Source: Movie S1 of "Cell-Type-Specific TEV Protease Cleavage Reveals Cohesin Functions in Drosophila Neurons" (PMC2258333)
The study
The authors made flies whose only Rad21, a subunit of the cohesin ring, carries sites for TEV protease. Expressing TEV in chosen cells or at chosen times cuts Rad21, so they can test what cohesin does in dividing and non-dividing cells.

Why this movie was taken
It is the control for movies of embryos that express TEV. This living embryo has no UAS-TEV, so Rad21 should stay intact. It shows epidermal cells around embryonic division cycle 14. Red is His2Av-mRFP1 (histone, marks DNA); green is EGFP-Cid (marks kinetochores). Single panel; each frame is a maximum projection of five confocal sections 600 nm apart, 100× objective. The caption gives 15 s between stacks; a clock in seconds is printed at lower right, starting at 0. No scale bar is visible. Occasional sideways jumps are stage movements made to follow germband extension. The supplied last frame is scrambled, so its clock cannot be read safely.

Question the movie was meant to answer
How do the chromosomes and kinetochores of these epidermal cells behave over time when Rad21 is not cut?

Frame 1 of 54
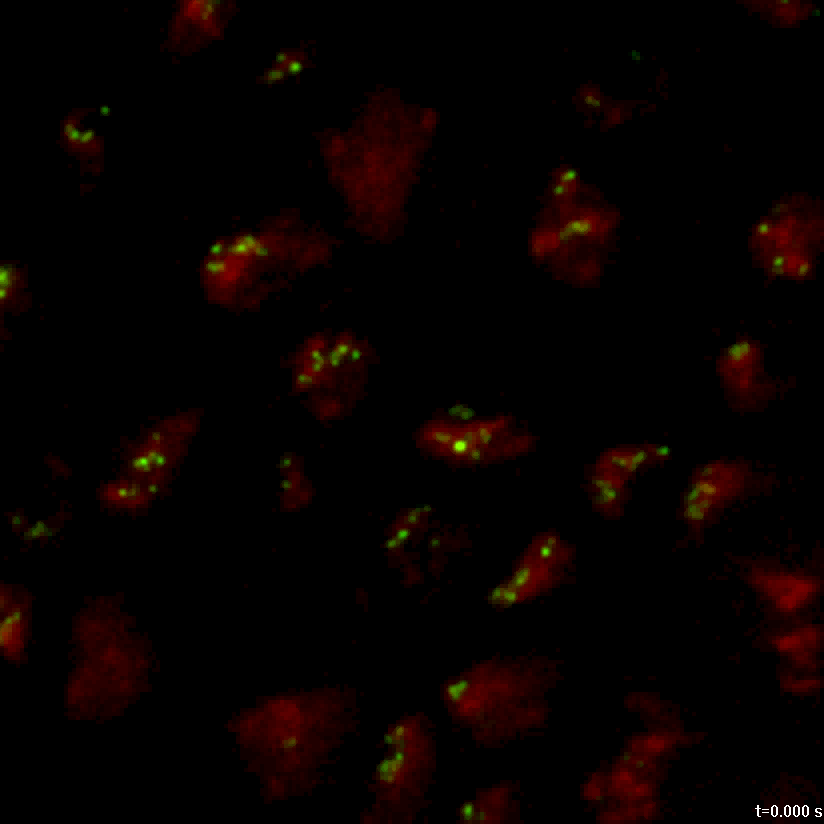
These are epidermal nuclei of a living fly embryo near cycle 14, where His2Av-mRFP1 reports chromatin and EGFP-Cid, the fly centromeric histone H3 variant, reports the chromatin on which kinetochores assemble. From other work, cohesin rings containing Rad21 hold sister chromatids together from replication onward. That cohesion lets sister kinetochores attach to opposite spindle poles and resist their pull until separase cuts Rad21 and anaphase begins. With no TEV expressed, this embryo should keep its Rad21 intact until that point, so it sets the normal timing and geometry of division for comparison with embryos in which Rad21 is cut early.

Most nuclei now look like interphase or possibly early prophase, with a broad, uneven histone signal. Centromeres gather in several of them as clusters or short chains of Cid spots toward one side, consistent with the Rabl arrangement left by the previous anaphase, and probably with several centromeres merged in one spot. At least one cell, at the right field edge, is probably already in prometaphase: its chromatin forms bright, irregular lumps without a smooth nuclear outline, and a few faint Cid spots lie between them. Beside it, two bright masses cut by the edge could be chromatid sets from a recent anaphase, but they show no Cid that would settle it. Other large, diffuse nuclei show almost no Cid, probably because their centromeres lie outside the thin imaged slab, so spot number cannot be read as chromosome number.

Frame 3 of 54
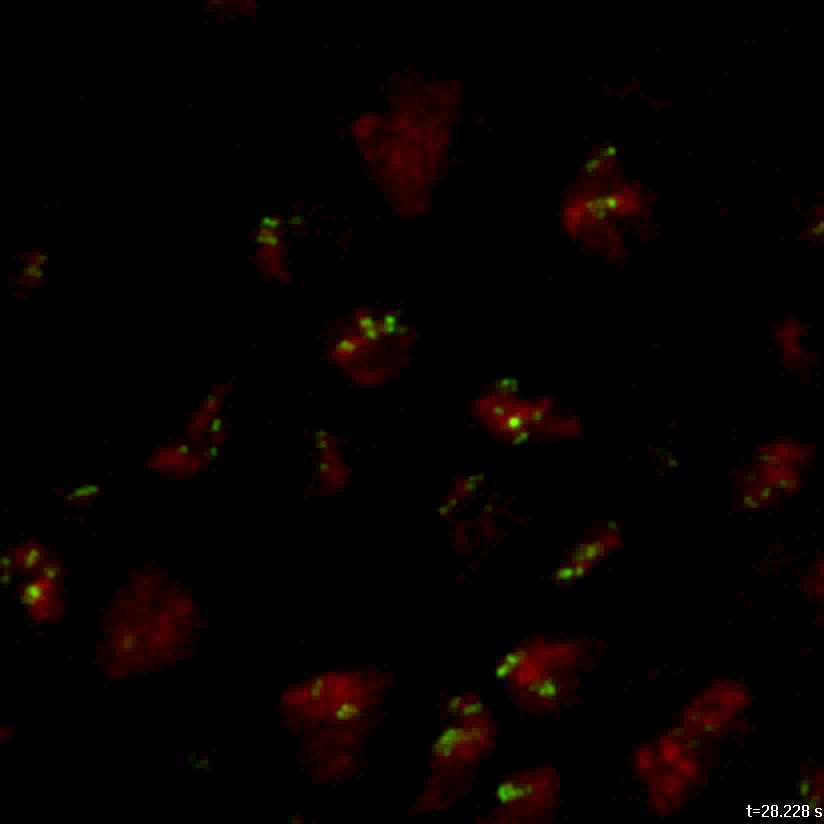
Most of the epidermal cells have not visibly advanced through the cycle in these 28 s, and no Cid groups are separating. What changed is mainly which level of each nucleus lies in the imaged slab. Several broad nuclei gain Cid clusters, while other nuclei lose much of their histone signal but keep Cid, and one near the middle is reduced to a few faint spots.

Both changes fit a slab that has moved toward the centromere-bearing side of the nuclei. In the Rabl arrangement of cycle 14 embryos that side is known to face apically, so the tissue probably sank slightly relative to the focus. This supports the earlier idea that Cid-poor nuclei had centromeres out of view, and it means the shrinking chromatin areas should not be read as condensation.

The right-edge cell is the exception to the interphase look. Its chromosomes lie as two lumpy masses on either side of a small band of Cid spots, which fits prometaphase: spindle microtubules probably hold the centromeres in the middle while the arms splay outward, and the sisters are still together.

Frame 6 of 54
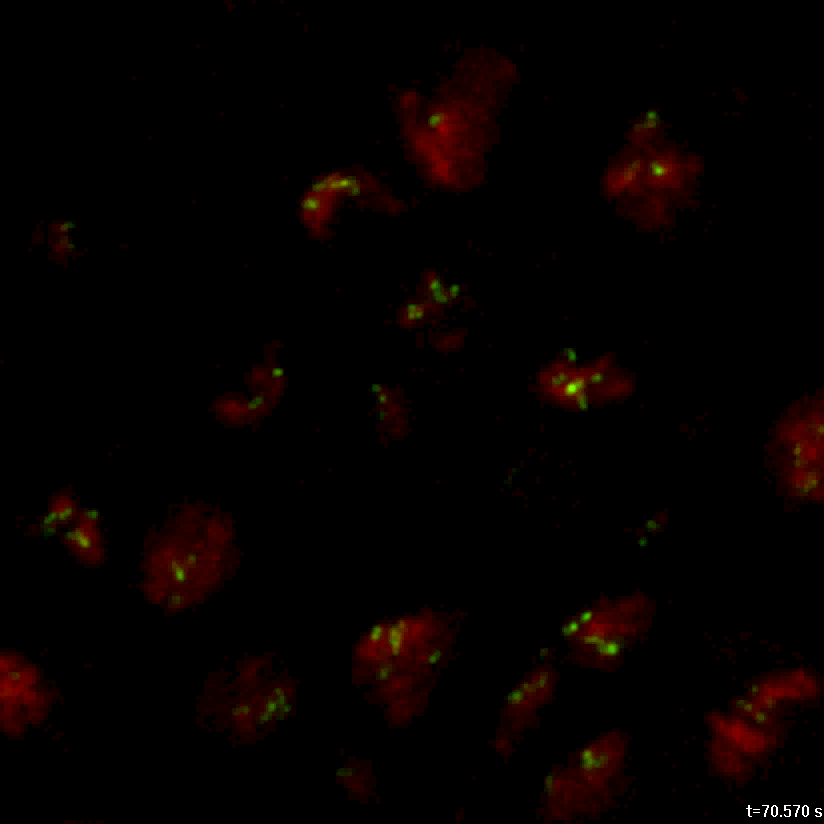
The right-edge cell holds a prometaphase or metaphase layout through 70 s: thick chromosome arms extend to both sides of a central band of Cid spots, and the Cid has not formed two separating groups. Spindle attachment at centromeres, with the arms left outside, would produce this, and sisters that stay together are what intact cohesin predicts. The other cells remain in interphase or early prophase, apart from a bright chromatin mass only partly in view at the opposite field edge. The cells drift together, smoothly and by somewhat different amounts, which suits germband extension better than a stage jump alone.

Nuclei also change depth, in opposite directions. Two broad, Cid-poor nuclei gain Cid spots, while a faint nucleus near the middle loses histone and then its last Cid. Near the lower left, a nucleus previously seen only as weak Cid gains chromatin. That corrects my simple picture of tissue sinking evenly: some nuclei enter the slab centromere side first as others leave by that side, probably because cells shift or the sheet tilts.

Nuclei that stay in view keep short Cid rows in roughly the same arrangement, with no sign of spindle-driven movement.

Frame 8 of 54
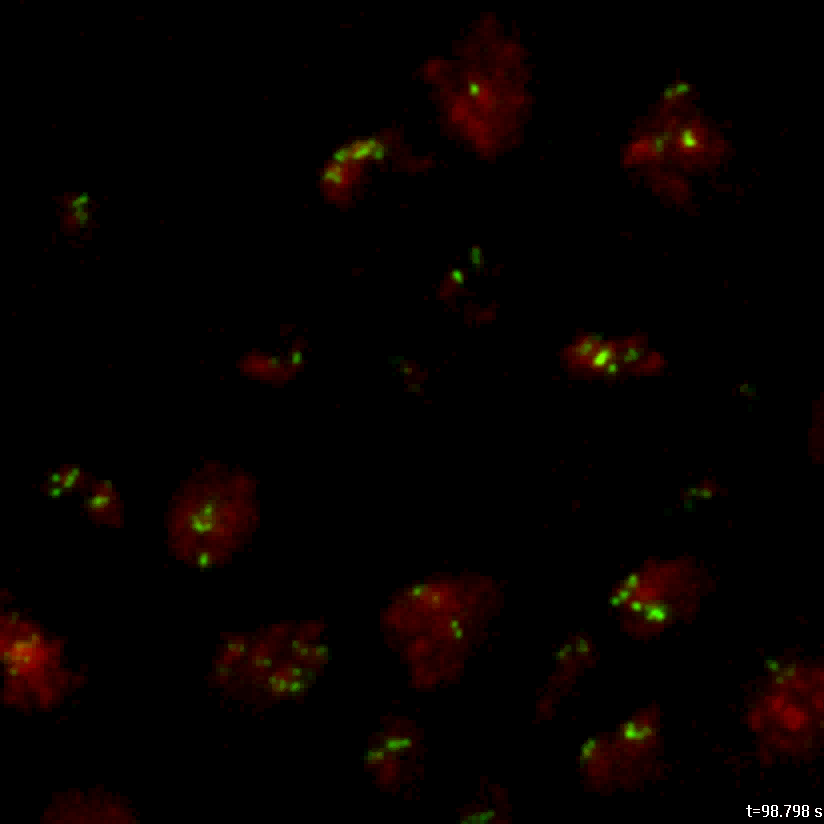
The right-edge cell is probably starting anaphase. Its Cid spots, central between two arm masses up to 85 s, lie at one rim of a rounder, lumpy chromatin mass at 99 s, as expected if one group of kinetochores is moving poleward, although the sister group is not visible and the spindle could instead have tilted. At the opposite field edge another cell is now clearly in mitosis: its bright chromosomes carry many small Cid spots across their middle, consistent with prometaphase or metaphase and with sisters still held together.

A third cell hints at a change. In the lower-left nucleus that earlier gained Cid, spots that were grouped on one side now lie across most of its width over patchy chromatin. Its centromeres may be leaving the Rabl cluster as chromosomes condense in prophase. However, the spread appears only in this last frame, so a new optical level could explain it equally well.

By contrast, a neighbouring nucleus keeps two converging Cid rows while drifting with the tissue. Its centromeres stay in place relative to one another, as expected for Rabl anchoring without spindle pull.

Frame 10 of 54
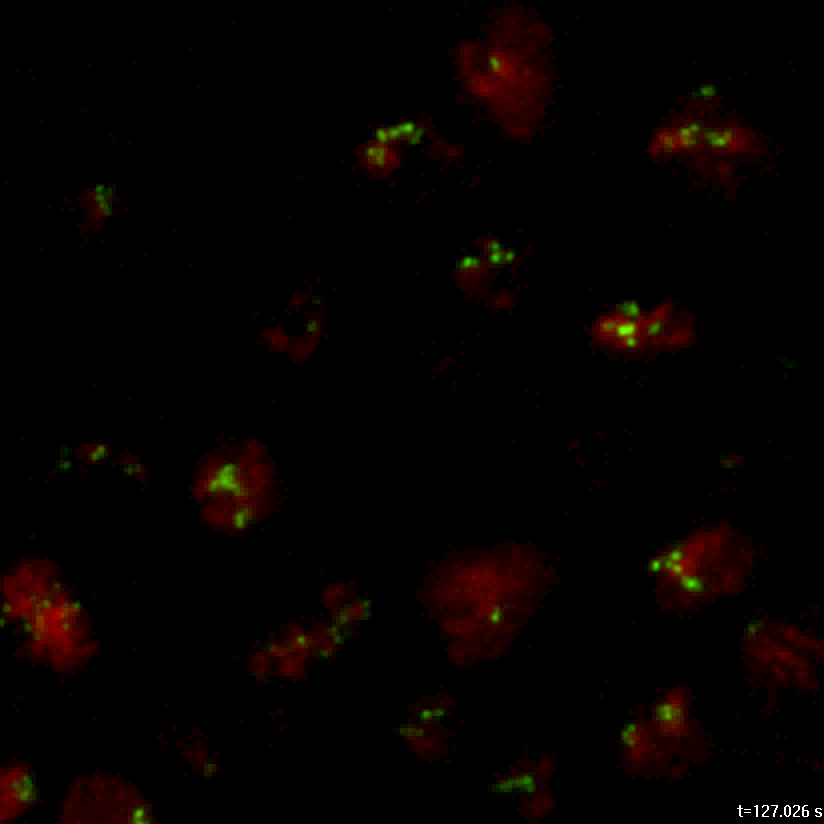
The right-edge cell is now in anaphase, the first segregation visible in the movie. By 113 s its chromatin has drawn out into parallel streaks that trail from a few Cid spots at one end, and by 127 s the set is shorter, still led by Cid. Kinetochores pulled toward a pole with the long arms dragging behind would give this layout. The sister set is cut off by the field edge, so only one half of the division can be judged.

The lower-left epidermal cell is the best candidate for entering prometaphase. Its Cid spots, scattered across the nucleus at 99 s, have redistributed over the next two stacks along a narrower, elongated and lumpy chromatin band. Spindle microtubules may be starting to gather its chromosomes, with intact cohesin presumably still holding sisters together. The band is bent and uneven, so it is not yet a metaphase plate, and a tilted nucleus leaving the slab could also look like this.

At the left edge, a bright, compact chromatin mass still carries many small Cid spots across its middle, consistent with prometaphase or metaphase. Other neighbours keep clustered Cid, so the cells are probably not dividing in unison.

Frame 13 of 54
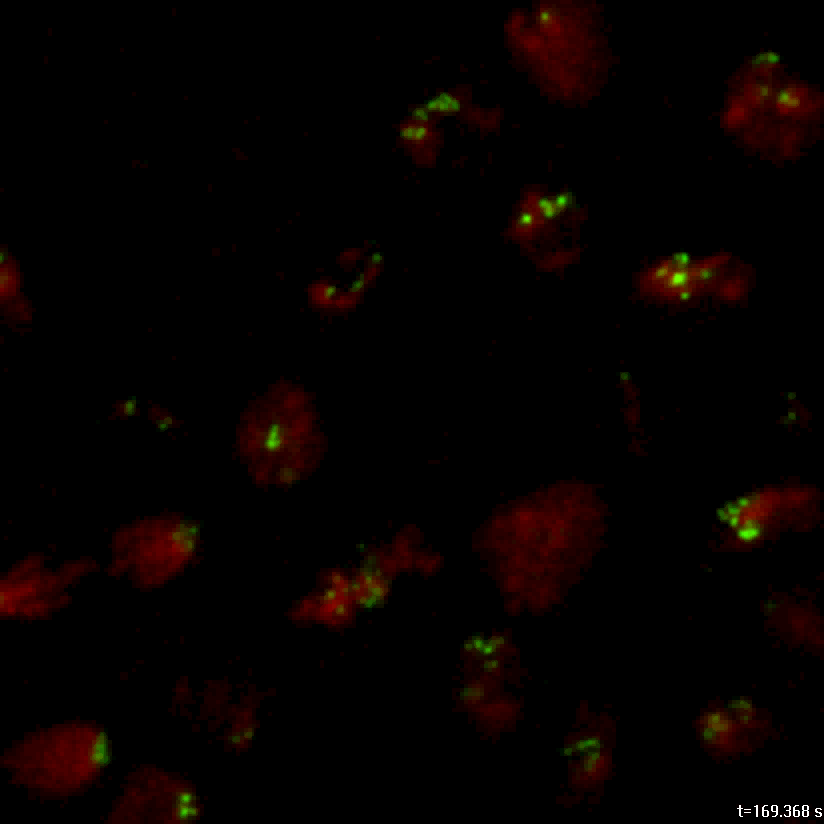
The left-edge epidermal cell has gone through anaphase, the first division in which both chromatid sets can be seen parting. Its chromatin mass at 127 s was probably a metaphase plate or the very start of anaphase. By 141 s the mass has broadened and Cid spots lie toward its opposite sides. By 155 s it is two streaked sets, and by 169 s a clear gap separates them.

The fully visible set carries Cid at its outer end, and its sister, cut by the field edge, trails chromatin arms back toward the gap. This fits spindle microtubules pulling kinetochores poleward after separase cleaves intact Rad21, although neither spindle nor cleavage is visible. Cid gathered at the poleward end would also give this daughter its Rabl arrangement.

The lower-left candidate has not followed: its Cid stays scattered along lumpy chromatin, compatible with prometaphase. Most neighbours keep clustered Cid, so the cells are not dividing in unison.

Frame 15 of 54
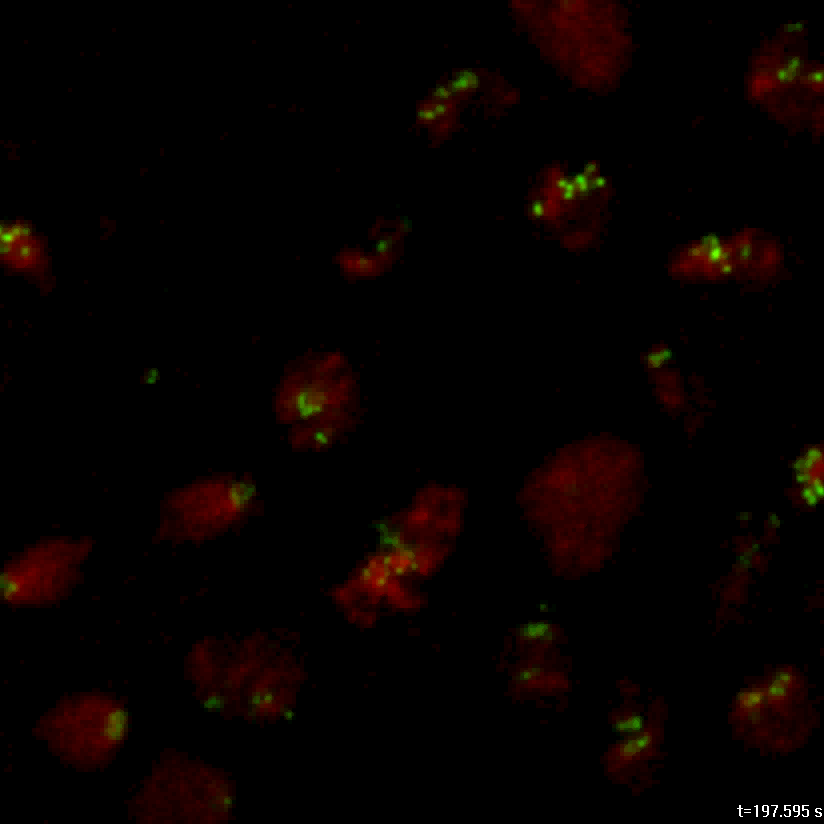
The dividing cell's two chromatid sets have moved further apart and become more compact, so it is in late anaphase or early telophase. Tissue drift has brought the second set fully into view. It carries Cid at the end facing away from its sister, so both sets now show the mirror-image, centromere-first polarity that the last note could document on only one side. The streaky trailing arms have drawn into smooth, tapered masses, and the gap between them has widened clearly in 28 s with no visible chromatin bridge. This is clean resolution of the sisters, as expected if cohesin is lost on time; spindle elongation probably contributes to the separation.

The lower-left prometaphase candidate now shows thick, curved chromatin arms spreading from a central band of Cid spots. This supports condensed chromosomes whose centromeres are being gathered by the spindle, though they form neither a tidy plate nor two separating groups. Neighbours mainly gain or lose signal through depth shifts and keep clustered Cid.

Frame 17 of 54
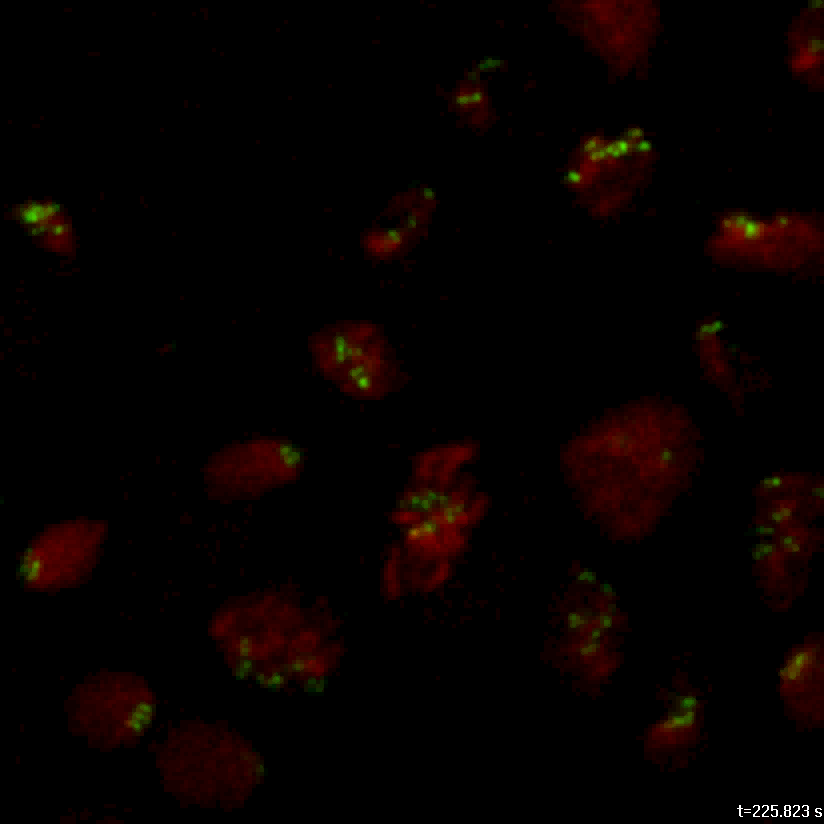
The prometaphase cell is still holding its sisters together while its spindle probably continues gathering kinetochores. Its Cid spots stay bunched in the middle third of the chromosome mass, and by 226 s individual thick arms splay outward, loops and gaps showing between them. Spindle attachment at centromeres, with arms pushed or left outside, would give this layout. The spots look like two short, uneven rows in the last stack, possibly sister kinetochores under tension, but they have not moved apart as groups, so this is not anaphase.

In the divided cell, the daughters have moved further apart over 28 s, and their tapered inner ends are rounding up. Cid remains at each outer end, consistent with telophase preserving Rabl polarity.

The large nucleus beside the prometaphase cell shows coarser chromatin with more Cid spots in an arc along one edge. It may be in prophase, although a depth shift could also reveal these. Other neighbours keep clustered Cid.

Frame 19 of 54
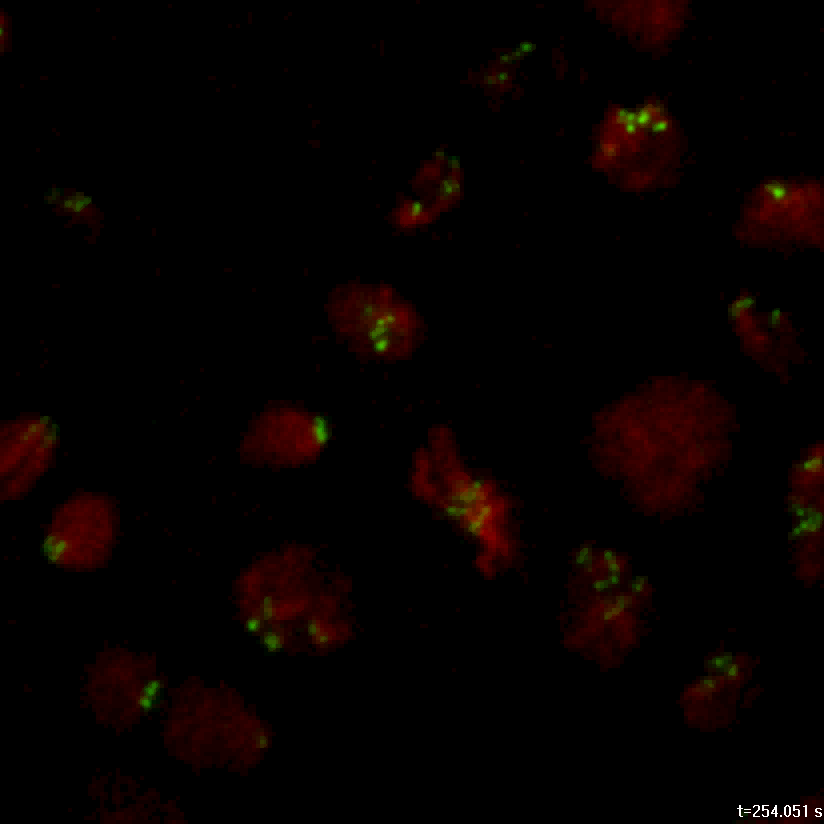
The prometaphase cell is drawing its chromosomes into a narrower band, so congression is probably advancing toward metaphase. The arms and loops that splayed out at 226 s fold into a slimmer bar by 254 s, with Cid still bunched at its middle. The two Cid rows suggested earlier did not persist as separating groups, so sisters appear to remain together, as expected with intact cohesin. The bar also swings by about 55° in 28 s, while the axis joining the two earlier daughters nearby barely turns. The tissue is therefore not rotating as a whole, and the spindle is probably rotating within the cell, as spindles do in several cycle 14 mitotic domains of the embryonic head (PMC9262390), though tilt through the thin slab could contribute.

The daughters move only slightly further apart and round up, their Cid packed into tight outer caps, consistent with telophase.

Drift brings in another nucleus at the left edge with parallel chromatin streaks and Cid near one end. This could be an anaphase set trailing its arms, but no sister set is visible. The large prophase candidate remains coarse but shows no clear progress.

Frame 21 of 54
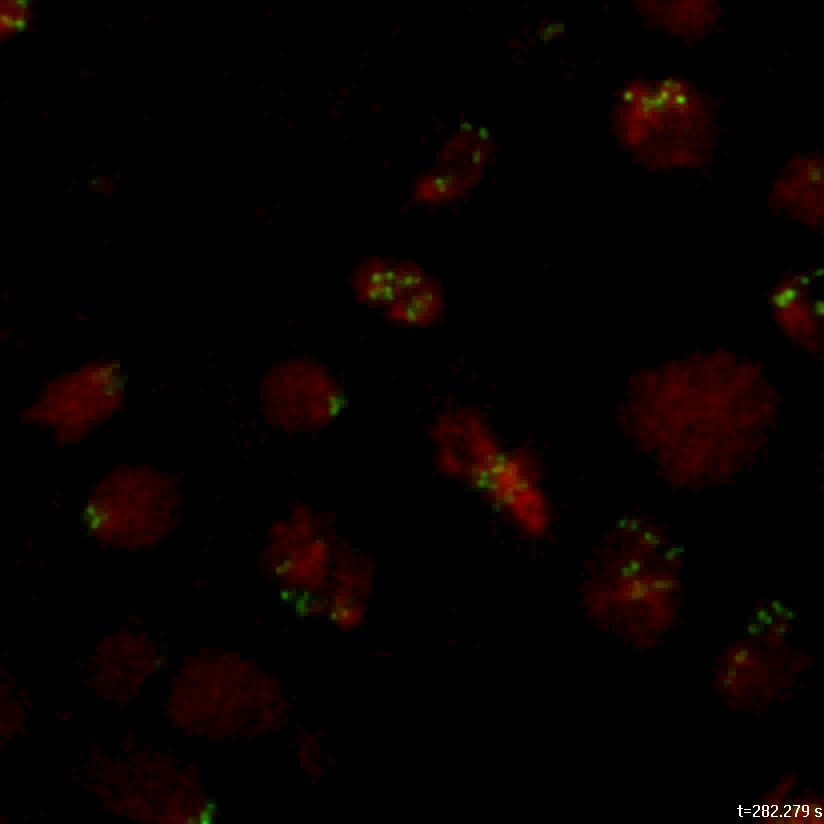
The divided cell's daughters have stopped moving apart and are rebuilding interphase-like nuclei. Their chromatin grows rounder and dimmer over 28 s, one of them clearly larger, and the distance between their Cid caps shrinks by about a tenth. Decondensation inside re-forming nuclear envelopes probably explains this, although no envelope is labelled. Cid remains packed at each outer end, so Rabl polarity is surviving the swelling.

The nucleus drifting in from the field edge now shows a Cid-capped front and tapered, trailing chromatin. This strengthens its reading as a late anaphase or telophase set, though its sister is still not visible.

The prometaphase cell's bar turns by about 10° more by 268 s and then holds its direction, so the rotation, close to 90° since 212 s, has ended. The spindle has probably settled on its final axis. An open loop stays at one end, probably from chromosome arms not yet drawn in. The many Cid spots stay in the middle third without splitting into two groups, so sisters still appear to be held together, as expected with Rad21 intact.

The large prophase candidate loses its smooth oval outline as a cleft opens between its chromatin lumps, with Cid along one edge. It may be passing from prophase into prometaphase, though a depth shift could contribute.

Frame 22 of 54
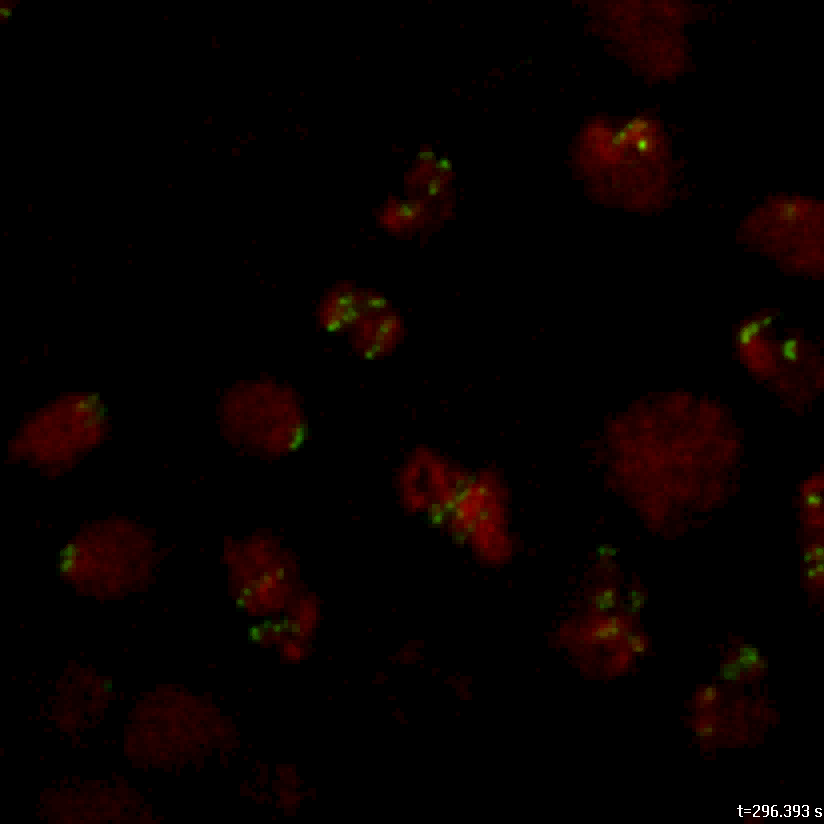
The prometaphase cell still holds its sisters together but has not tightened into a tidy metaphase plate. In 14 s its bar broadens around the middle, and the arms left at one end now form an almost closed ring around a chromatin-free hole. That interrupts the steady closing seen earlier, so arms are probably still shifting, although spindle tilt through the slab could also widen the bar. Some Cid spots form a short row crossing the bar, with others beside it, but no two groups separate.

The large prophase candidate is now better read as an early prometaphase cell: its oval nucleus has become a narrower, lumpy mass, with two roughly parallel Cid rows flanking the cleft. Chromatin lies mostly on the far side of each row, the reverse of the centromere-first anaphase arrangement, so these rows are not segregating sisters but probably centromeres of condensed chromosomes not yet gathered by the spindle. In a cell across the dividing one, toward the lower right, a large nucleus with scattered Cid also starts to draw in and brighten into lumps, which may be the same step, though depth could add to it.

The daughters keep their spacing and outer Cid caps, while the telophase nucleus near the field edge loses its pointed tail and rounds up.

